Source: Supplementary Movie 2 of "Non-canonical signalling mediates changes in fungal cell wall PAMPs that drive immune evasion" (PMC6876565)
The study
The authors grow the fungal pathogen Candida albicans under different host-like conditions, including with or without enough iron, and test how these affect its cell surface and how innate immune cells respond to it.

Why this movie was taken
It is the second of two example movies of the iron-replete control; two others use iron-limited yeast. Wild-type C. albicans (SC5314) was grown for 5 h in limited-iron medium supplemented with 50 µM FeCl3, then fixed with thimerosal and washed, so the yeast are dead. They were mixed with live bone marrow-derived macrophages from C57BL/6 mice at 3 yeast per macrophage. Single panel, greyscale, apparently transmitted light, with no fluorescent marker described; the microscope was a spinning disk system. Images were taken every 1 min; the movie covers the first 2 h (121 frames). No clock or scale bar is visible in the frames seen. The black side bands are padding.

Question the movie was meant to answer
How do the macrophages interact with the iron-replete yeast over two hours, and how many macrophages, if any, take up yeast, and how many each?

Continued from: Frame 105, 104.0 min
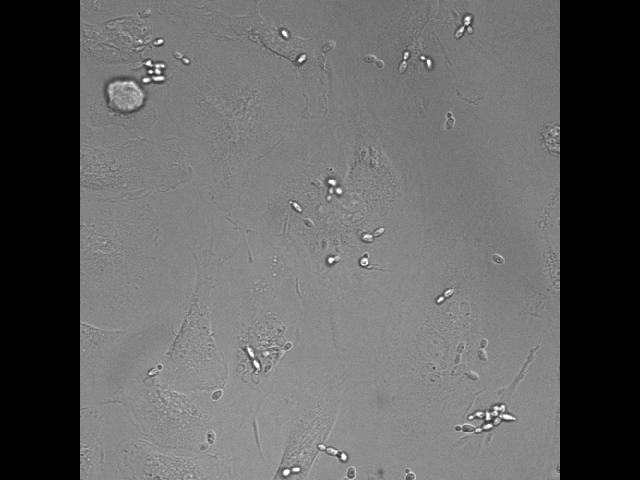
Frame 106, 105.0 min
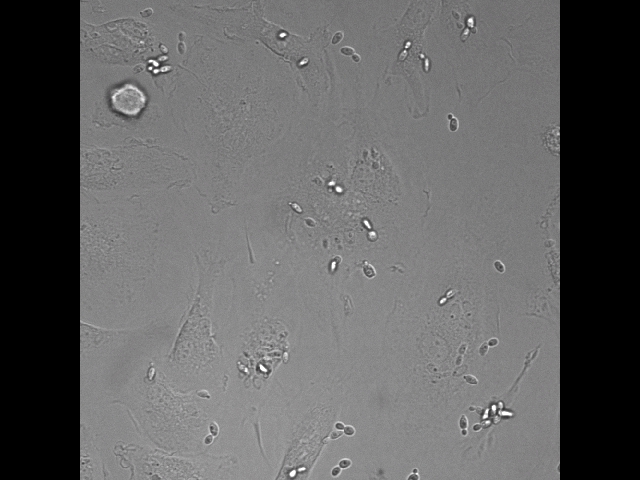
The macrophages hold most of their yeast through this minute, but there is no convincing new engulfment. Many more thin margins and flat, dull yeast are visible, mainly because the focus has moved toward the substrate; the long lamella below the upper-right macrophage was already faintly present, so it need not be new growth. Two mother-bud pairs stay bound to that cell.

The granular macrophage left of centre shows yeast-sized ovals crowded around one tilted bright yeast, still with one at its flank. It remains the best candidate for multiple uptake, although focus could have revealed surface-bound yeast.

The central macrophage's right-hand pair pivots while staying bound. Below it, the end-on yeast tips flat and the strand now lies apart from it, so the tether I proposed is doubtful.

At lower right, the yeast rows bunch at the base of the long process, leaving one mother-bud pair aside: partial traction or loose clumping. The rounded macrophage stays bare.

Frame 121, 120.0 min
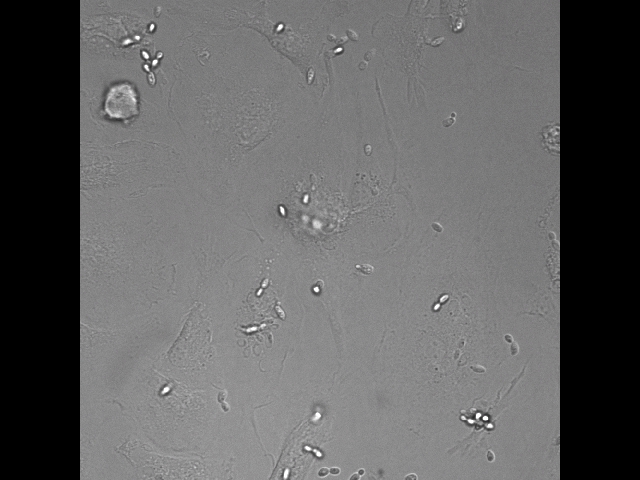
The macrophages end the two hours still holding and moving yeast, but no count of engulfed yeast is secure. The central macrophage carries its right-hand pair from the margin to mid-body between 108 and 115 min. The pair then blurs as the cell gathers into a compact granular mass by 118-120 min. Contraction probably thickens the cell and lifts the pair out of focus, either on top or in phagosomes, so this is a possible uptake, not proof.

The granular macrophage left of centre elongates and its cluster opens: one bright pair reaches the upper end and others cross the body or flank it, so those are probably on its surface. The pale ovals at its lower end keep their arrangement while the bright yeast glide past, and their contrast is roughly half that of free yeast lying at the same focus. My multiple-uptake case therefore rests on the ovals, which could be internalised yeast or vacuoles.

The upper-left macrophage pushes a brief knob toward adjacent yeast at 110 min, then withdraws without capture. On the upper-right macrophage, a bright yeast group drops within a minute, at 107-108 min, to low-contrast ovals in the same arrangement and stays so until 117 min. It has sunk to the substrate plane or been drawn into the cell edge rather than lost. The lower-left cell's yeast is back over its upper body from about 113 min, and the lower-right cluster stays together on its tapered macrophage.

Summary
Live macrophages did the active work in this movie: they bound killed yeast with their edges and long processes, and moved them by actin-driven spreading and contraction (the mechanism is inferred). Early capture was quick. The lower-left macrophage gathered yeast by 4 min, overlapped them by 15-16 min and flattened around a central cluster by 23 min. The granular macrophage left of centre collected a larger catch from 27-33 min and compacted around it at 46-49 min. Its bright yeast protruded again by 79 min and spread apart by 120 min, but low-contrast ovals, seen inside its lower end from 11-16 min, were still there at the end.

Binding often lasted without visible engulfment. Two macrophages near the centre, a once-rounded cell and its broad neighbour, carried yeast in and out across their bodies. The upper-left rounded cell probably lost its first yeast at 36 min, took a second at 37 min and released it at 55 min. At lower right, yeast piled onto one small tapered macrophage by 65 min and later opened into a rosette over it. Several of my uptake calls were withdrawn as yeast moved outward again. No hyphae grew, as expected of dead yeast.

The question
The movie answers this partly. Macrophages clearly contact, bind, drag and sometimes lose iron-replete yeast, and cells differ widely. Uptake is probable in two: the lower-left macrophage (15-23 min) and the granular one left of centre. For the second, the best evidence is the dull ovals that travel with the cell; its brightest yeast move freely and probably lie on top. The broad central macrophage is a possible third at 115-120 min. The granular cell carries at least five bright yeast bodies at 49 min, but that counts association, not uptake. The upper-left rounded cell shows no convincing uptake. Unlabelled images in a shifting focal plane cannot separate internal from overlying yeast, so I give no number per cell. One movie of the control cannot show an effect of iron.

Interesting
First, bound yeast travel inward and outward on macrophages for many minutes (the once-rounded cell, 43-58 min; its broad neighbour, 89-120 min). In J774 macrophages, live wild-type yeast were engulfed on average 6.7 min after contact and UV-killed yeast after 4.2 min (PMC3305454), so binding here often outlasts the usual uptake time, though cells and killing method differ. Phagocytosis may stall after adhesion, with yeast riding cortical flow. I am fairly sure of the movement, less sure that yeast are outside. Staining external yeast with a membrane-impermeant antibody, with an actin reporter and z-stacks, would test this.

Second, the upper-left macrophage stays motile but loses two yeast in turn and never takes the neighbouring cluster. It may have few fungal receptors or be in a different activation state. The cluster is a weaker test, because another macrophage's thin process probably holds it. Confidence is low to moderate, from one cell. Live Dectin-1 labelling, then scoring uptake per cell, would test it.

Third, long processes contact yeast far from the cell body. One recoils from 10 to 14 min. Another hauls three yeast at 24-27 min; two stay at that macrophage's margin for many minutes, and the third passes to the rounded neighbour. This could extend capture range and share yeast between cells. Drift and yeast sticking together still compete, so confidence is moderate. Inert beads, receptor blockade and myosin inhibition would help separate these.

